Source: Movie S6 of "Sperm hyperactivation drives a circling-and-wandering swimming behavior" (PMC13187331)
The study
The authors film bull sperm swimming in microfluidic chambers (30 µm high, 38 °C) filled with a Newtonian buffer (TALP) or a mucus-like viscoelastic fluid (TALP + 1% polyacrylamide, PAM), with or without caffeine, which induces hyperactivation, to study swimming and interactions with walls.

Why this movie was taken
It is part of the tests of sperm in the viscoelastic fluid near convex walls, here round pillars. Phase-contrast microscopy, no fluorescent marker; thawed, cryopreserved sperm from egg yolk extender. Two panels, as labelled in the frames: left, pillar 300 µm in diameter, TALP + 1% PAM; right, pillar 100 µm in diameter, TALP + 1% PAM + 6.0 mM caffeine. The written legend gives caffeine for both panels; the label on the left panel does not. The left panel's clock runs from 00:00 s to 41:35 s, probably seconds and hundredths; time since sperm entered the chamber is not stated. No scale bar; the pillar diameters give scale.

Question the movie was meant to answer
How do sperm move at and near the pillar's curved wall in each panel?

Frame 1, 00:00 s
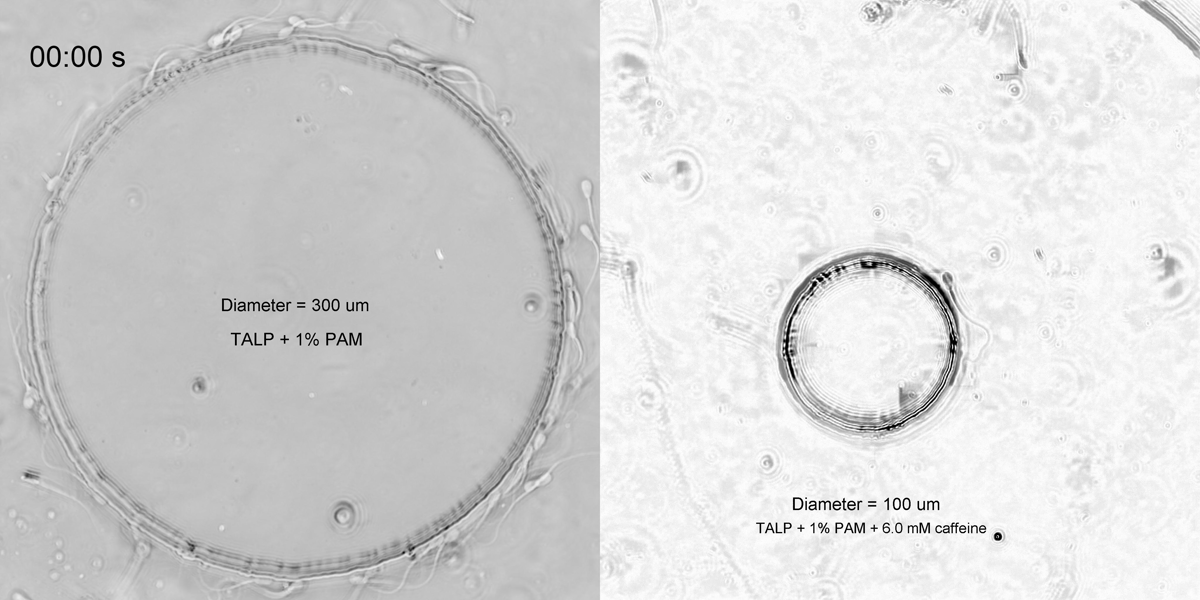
Bull sperm are self-propelled cells: a flat, paddle-shaped head carries the DNA, and dynein motors along the flagellum, fuelled by ATP, slide microtubules to send bending waves toward the tail tip. Near a surface, fluid forces and direct contact of head and tail usually turn sperm along the wall. A convex pillar tests this, because the wall keeps curving away and a cell must keep turning inward to stay. PAM adds mucus-like elasticity, which is known to alter the beat and the swimming path. Caffeine blocks phosphodiesterases, raising cAMP, and also raises calcium, favouring the deep, asymmetric beating of hyperactivation.

At the 300 µm pillar, many sperm already crowd the rim, most lying roughly tangential with their flagella along the wall and overlapping in places; a few lie farther off or at an angle. At the 100 µm pillar, one sperm is clear, its head at the wall and its flagellum bowed outward into the fluid, consistent with a large-amplitude beat, though one frame cannot establish hyperactivation. Whether these cells are swimming, pushing in place or stuck is not yet known. Pillar size and labelled caffeine both differ, and the right panel's processed background may hide cells, so the panels are not a clean comparison.

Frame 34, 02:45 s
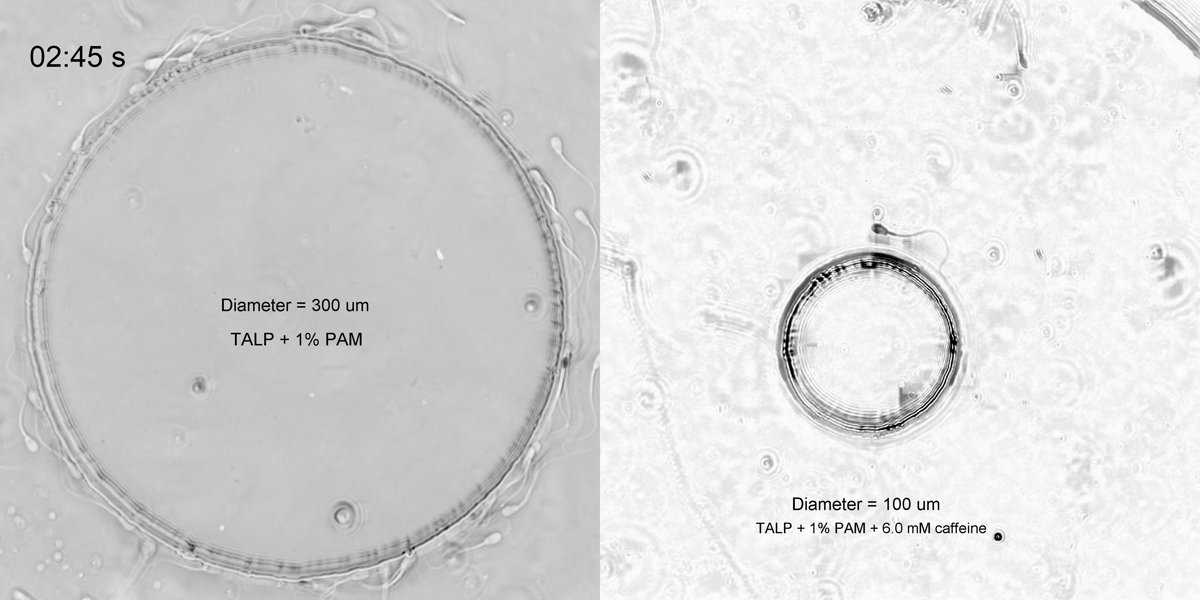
Beating flagella drive these sperm along both walls, so they are not simply stuck. At the 300 µm pillar, traffic runs both ways at similar speed: about a dozen sperm circle counterclockwise while about five, several with small dark heads, run clockwise and slip past them. Neither a steady flow nor one shared leader can explain that. One cell near the top covers about 50 µm of rim counterclockwise; another advances about 20 µm off the wall, so continuous head contact is not required. One at the lower flank, already pointing outward, swims away and leaves the field.

At the 100 µm pillar, the sperm travels an eighth of the circumference, about 45 µm of path. Its path bends nearly as much as the wall, but it heads slightly outward, so the gap widens from about 6 to 14 µm. Its head keeps its broad face in view, so it is probably not rolling. In other work, 1% PAM suppresses rolling in bull sperm, and an asymmetric beat then bends the path into a circle [PMC8387022]. Caffeine may enhance that asymmetry. Detachment is not yet established.

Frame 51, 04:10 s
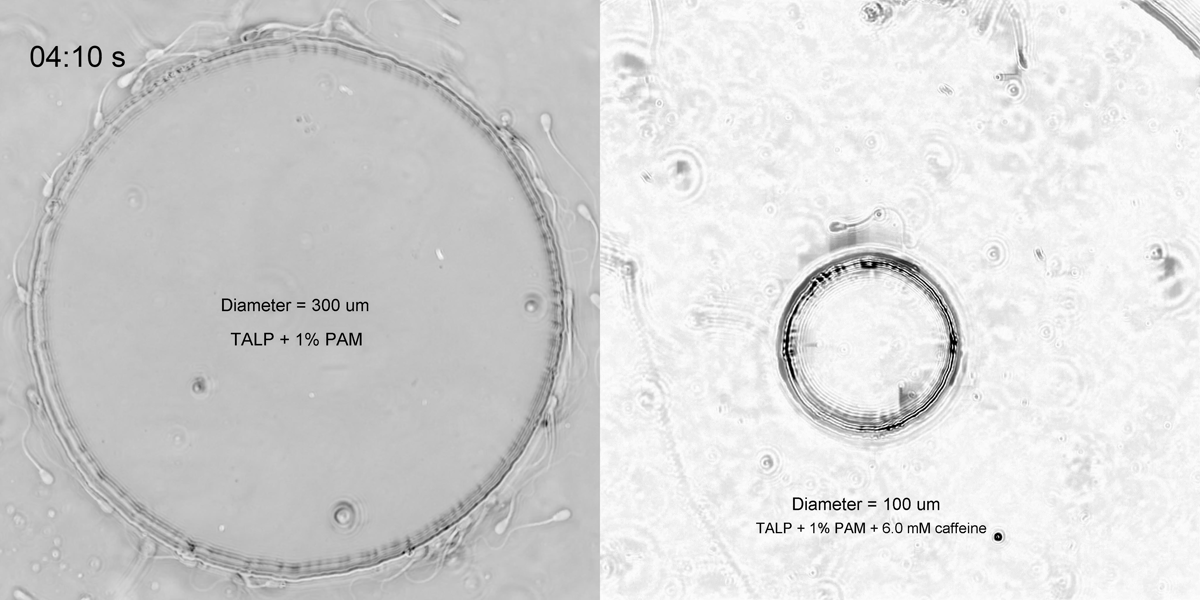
The sperm at the 100 µm pillar keeps curving inward, but not yet enough to close on the wall. It swims about 23 µm while its path bends by some 15–20°, about as much as the wall, so its slightly outward heading still widens the gap from about 14 to 18 µm. Its head swings side to side with each beat as bends travel down the flagellum, and the tail tip often sweeps toward the wall. These two-sided bends do not show clear hyperactivation. A path curving at nearly the pillar's own rate could explain both the drift and the lack of escape.

At the 300 µm pillar, sperm still run in both directions along the rim. One advances about 20–25 µm counterclockwise down the left flank, and another about 15 µm at 20–25 µm from the wall. At the lower flank a sperm now points outward, head nearly 40 µm off, probably leaving; crowding may contribute.

The clock gains five units per frame and rolls over at 60, so its last field cannot be hundredths. The true frame interval is unknown, and speeds are safer compared per frame than in µm/s.

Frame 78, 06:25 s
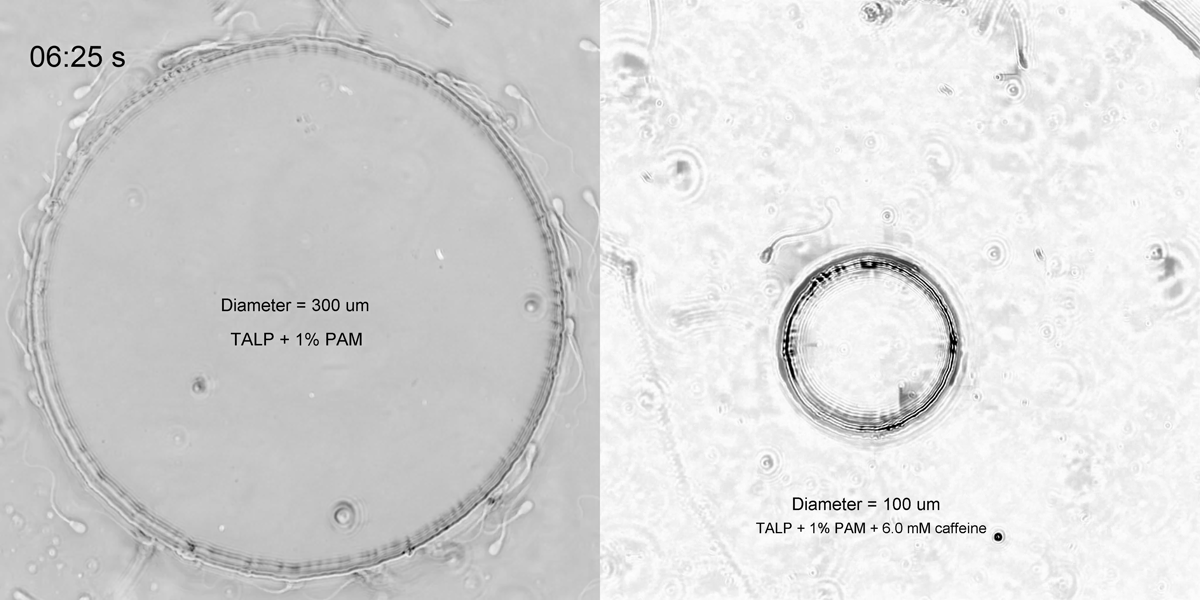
The sperm at the 100 µm pillar is turning inward about as fast as the wall, yet it still gains distance because it began this stretch heading outward. The gap widens from about 18 to 24 µm as it advances about 41 µm. The head swings steeply toward the wall as a deep bend arches the flagellum, which then passes through an S-shape. One deep bend could reflect caffeine, but sustained hyperactivation is not shown. Turning this far out needs no head contact, so asymmetric beating probably supplies it.

At the 300 µm pillar, the broad curve carries sperm both ways. Counterclockwise cells climb the right flank with heads at the rim, while clockwise cells with small dark heads descend past them along the lower right. Another at the upper right swims about 20 µm off yet stays nearly parallel, so inward turning probably needs no contact here either. Neighbours and fluid coupling may contribute. The outward-pointing sperm at the lower flank has now left, so retention is incomplete.

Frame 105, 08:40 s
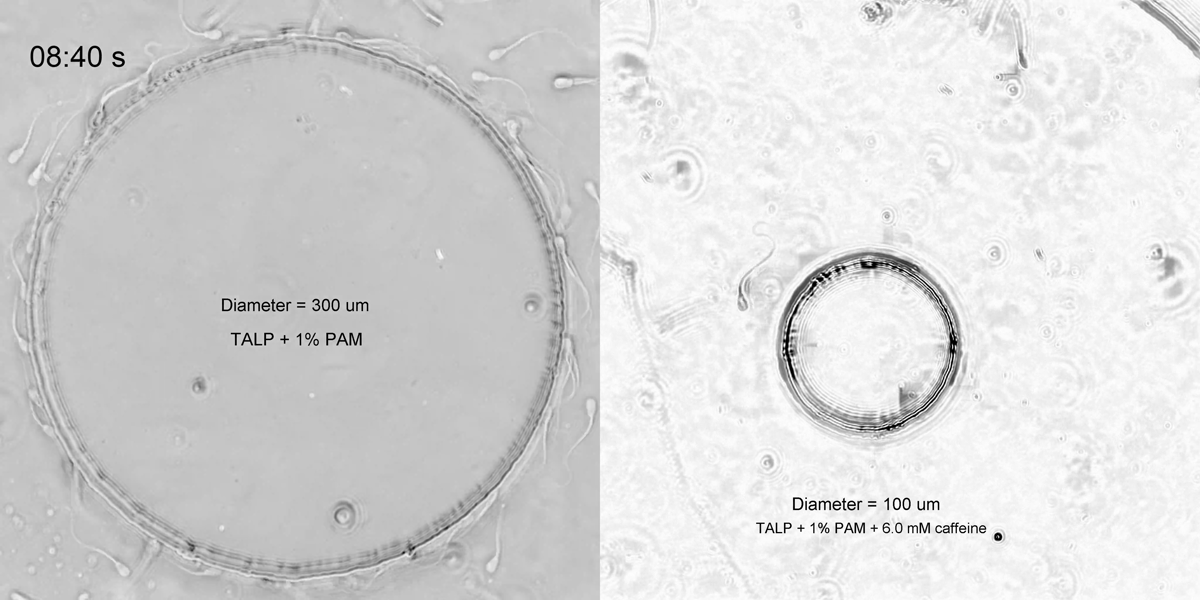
The sperm at the 100 µm pillar now turns inward faster than the wall beneath it curves, which ends its outward drift. Its path bends by roughly 40° while the wall rotates about 23°, and the gap holds near 24 µm. It advances only about 30 µm, against about 41 µm over the previous equal interval. Its nearly straightened flagellum becomes deeply bent and S-shaped, while the head swings from outward to wallward. Asymmetric beating probably trades forward progress for turning, and caffeine may favour it. Since the head makes no contact, this is more likely the cell's own curved path than a grip on the pillar, though fluid coupling cannot be excluded.

At the 300 µm pillar, two counterclockwise sperm climb the right flank along the rim by about 45–65 µm, and an outer neighbour covers similar ground at a gap of about 20–25 µm. Clockwise cells keep passing in the opposite direction. At the upper left, another sperm drifts from about 18 to 27 µm away, so the broad curve holds cells imperfectly. Two free sperm now point inward near the upper right, possible recruits to the rim.

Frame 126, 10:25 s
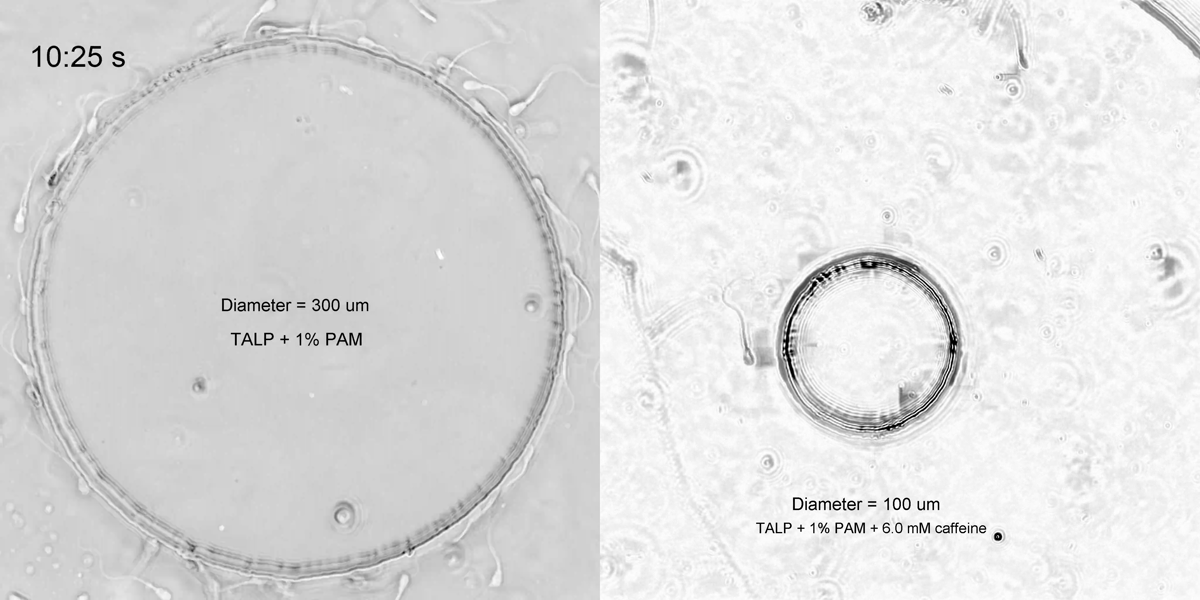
The sperm at the 100 µm pillar now turns inward faster than the wall curves away, so it is drawing back toward the pillar. Its gap narrows from about 24 to 17 µm, dipping briefly to about 14 µm as a deep flagellar bend throws the head wallward. The head then swings back and the flagellum relaxes into an S, so part of the approach is beat-linked yaw. It covers about 30 µm in a shorter interval than before, so forward progress has partly recovered. Asymmetric bending probably drives the turn. Without contact, an intrinsically curved path and fluid coupling to the wall both remain possible, and sustained hyperactivation is still not shown.

At the 300 µm pillar, two free sperm swim in at the upper right. The first reaches about 7 µm from the rim and swings round to run counterclockwise. The second heads almost straight at the pillar, closing from about 42 to 13 µm with its flagellum trailing outward; it has not yet joined. The rim population can thus gain as well as lose cells. Along the rim, counterclockwise sperm advance by about 40 µm while clockwise cells continue to pass them.

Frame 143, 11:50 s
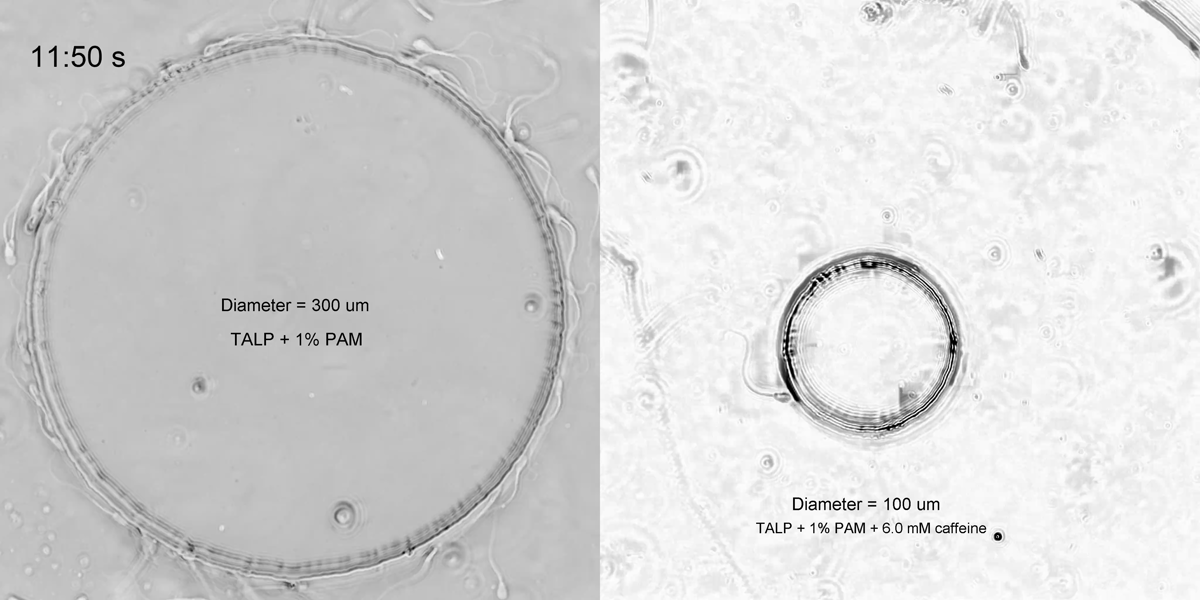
The sperm at the 100 µm pillar has regained the wall: its head centre closes from about 17 to 6 µm, leaving the head tip at or nearly at the rim. The head swings between pointing into the wall and lying along it, but the gap shrinks through these swings, so this is a real approach rather than yaw alone. The flagellum alternates between a strong arch and a flatter wave, carrying the cell about 30 µm in a shorter interval than before. Propulsion has recovered while inward turning persists. A curved swimming path could therefore carry sperm back to a tight convex wall, whether or not caffeine caused it. Image processing darkens the adjacent wall, so contact is uncertain.

At the 300 µm pillar, the incoming sperm covers its last 13 µm and drives its head into the rim between passing neighbours. It then stalls almost end-on, flagellum still trailing outward, probably pushing against the wall without yet having aligned. At the upper left, another advances about 20 µm while keeping a gap near 10–12 µm, so following still needs no head contact.

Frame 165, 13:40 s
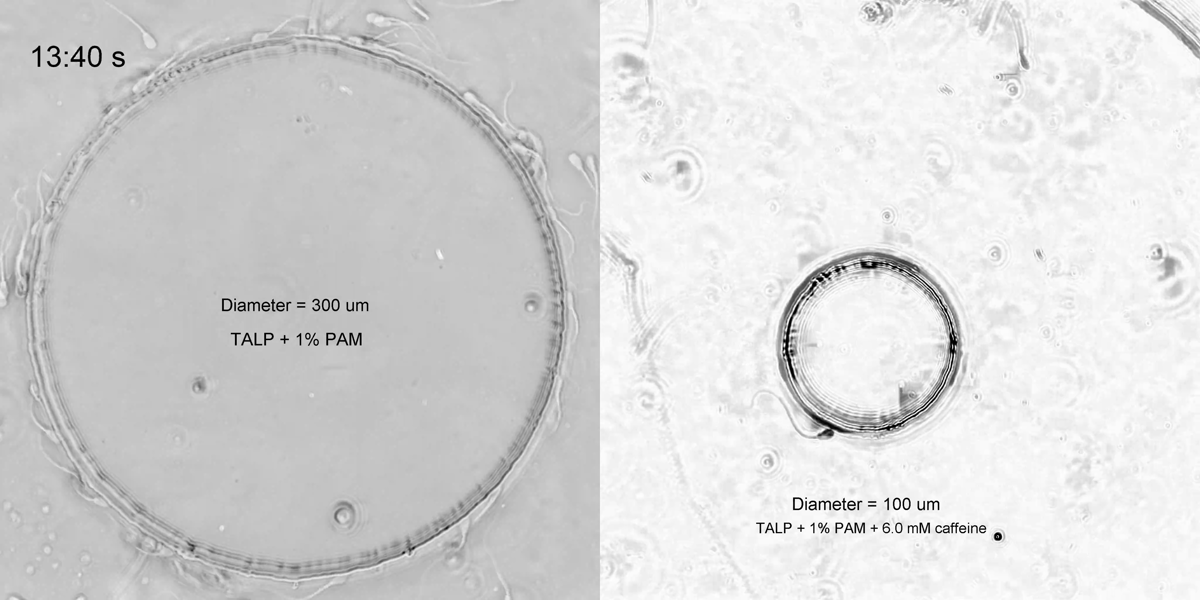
The sperm at the 100 µm pillar now follows the tight curve, an outcome its early drift had seemed to argue against. Its head advances about 30 µm around the wall while its centre stays roughly 5–7 µm from the rim. The head alternates between pointing wallward and outward as the flagellum arches and relaxes into an S, yet these swings do not break the association. The same distance took about 30% longer than before, so pushing or drag near the wall may slow it. Wall forces may now supplement its own curved path; the darkened rim still leaves steady contact, and caffeine's role, unproven.

At the 300 µm pillar, the incoming sperm resolves its end-on stall by turning clockwise. Its broad bright head becomes small and dark, probably as it rolls or tilts, and it starts down the right flank beneath counterclockwise cells climbing over the same stretch. Near the top, a counterclockwise sperm advances about 25 µm as its gap grows from about 10 to 14 µm. At the upper left, a free sperm swims in from nearly 40 to about 17 µm and curves to run clockwise.

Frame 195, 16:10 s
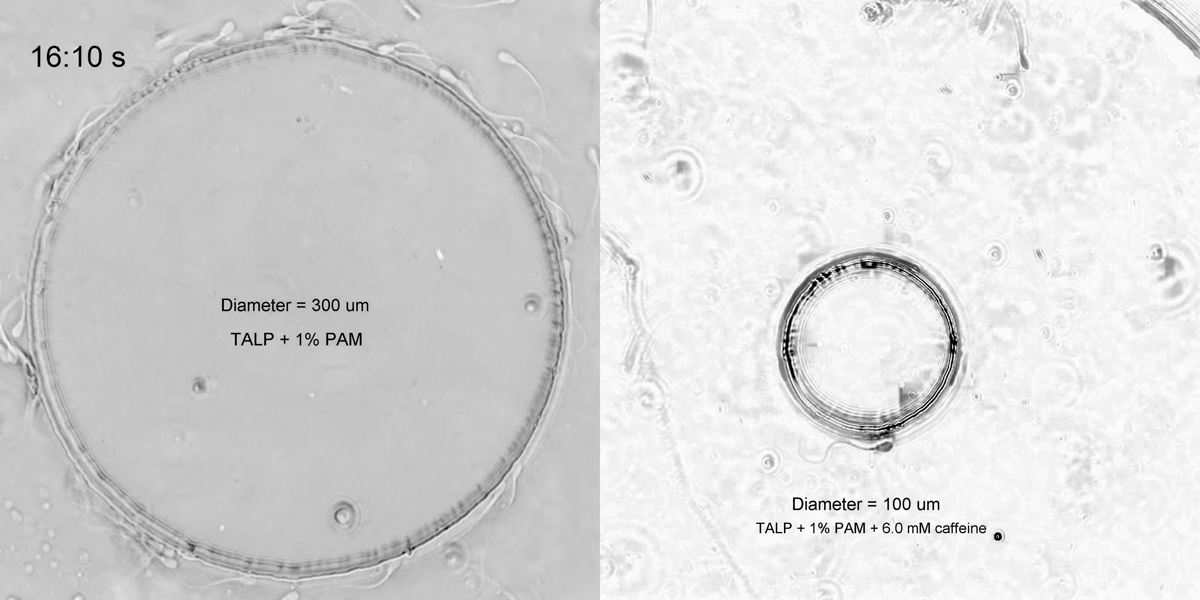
The sperm at the 100 µm pillar keeps circling, so regaining the wall was no brief touch. Its head moves about 35° around the curve (roughly 34 µm) with its centre 5–8 µm from the rim, still counterclockwise. Progress comes in pulses with the beat, and average speed is somewhat lower than last time, fitting continued drag or pushing. Near-wall forces plus its own asymmetric beat could hold it there; caffeine's part is still untested.

At the 300 µm pillar, the recruit swims clockwise down the upper right flank for about 50 µm, its small dark head at the rim, passing several counterclockwise sperm without either side being turned back. Opposing traffic can therefore share the same strip of wall, perhaps at different heights in the chamber. Farther out, one sperm covers about 70 µm while its gap grows from about 24 to 29 µm, as expected for a nearly straight pass. Near the top, the other newcomer closes to about 7 µm and runs clockwise for about 40 µm without settling onto the wall.

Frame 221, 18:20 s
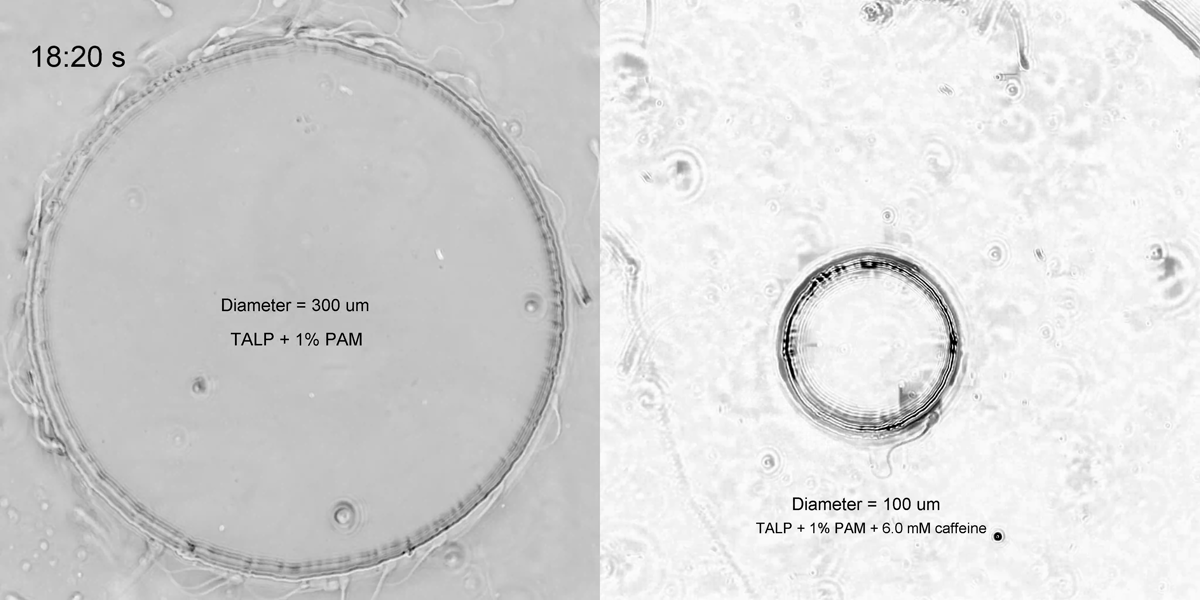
The sperm at the 100 µm pillar keeps turning inward fast enough to stay on the tight wall. It advances another 30° or so (roughly 30 µm) at about its previous pace, its head centre usually 3–6 µm out. The head pitches repeatedly toward the wall between flatter phases, while the flagellum hooks outward. Steady asymmetric beating probably sustains the hold, without isolating caffeine's effect.

At the 300 µm pillar, the recruit that turned clockwise on arrival continues head-first down the right flank for about 30 µm, then swings outward to a gap of about 10 µm. A counterclockwise sperm climbs about 40–45 µm over the stretch below it. Near the top, the newcomer that had been skirting the rim clockwise keeps bending to its own left, so its path carries it away and out of the field. For a sperm that turns left, a pillar on the right is probably only grazed, whereas a pillar on the left lies inside the turn and can hold it.

The distant sperm at the upper right draws away, from about 29 to at least 34 µm, before leaving the field, supporting a nearly straight pass rather than capture.

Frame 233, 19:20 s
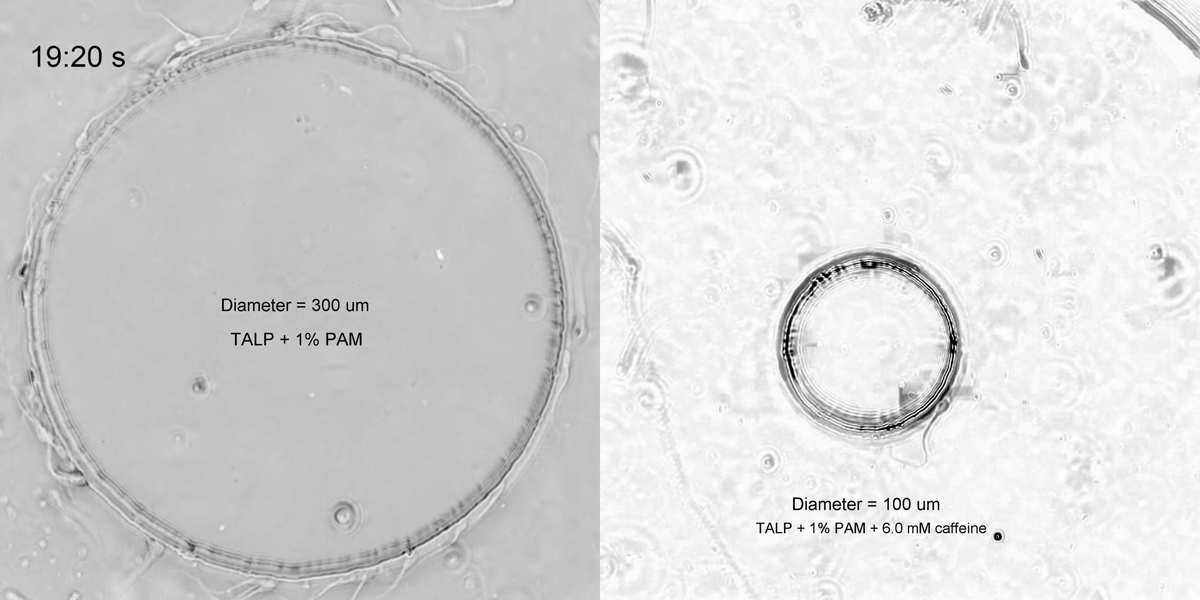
The sperm at the 100 µm pillar keeps its hold but slows. Its head advances only about 9–10° (about 9 µm), still counterclockwise and at or very near the rim, at roughly two thirds of its previous pace. The flagellum changes from a hook to a broad outward arch, then a tighter S, then an arch again, without carrying the head away. The association has therefore survived repeated beat cycles. The slowing probably reflects drag or pushing at the wall, though an intrinsic change in beating is possible.

At the 300 µm pillar, a sperm in the lower-left cluster advances about 20 µm counterclockwise with its head against the wall. A flagellum there arches deeply outward, though overlap hides which head it belongs to. Strong bending is thus not confined to the panel labelled with caffeine, so it cannot by itself reveal the drug's effect. The clockwise sperm on the right flank travels about 15 µm and its gap shrinks from about 10 to 7 µm, so it turns inward with the curve rather than leaving. Another sperm swims in from nearly 30 to 7 µm at the upper left.

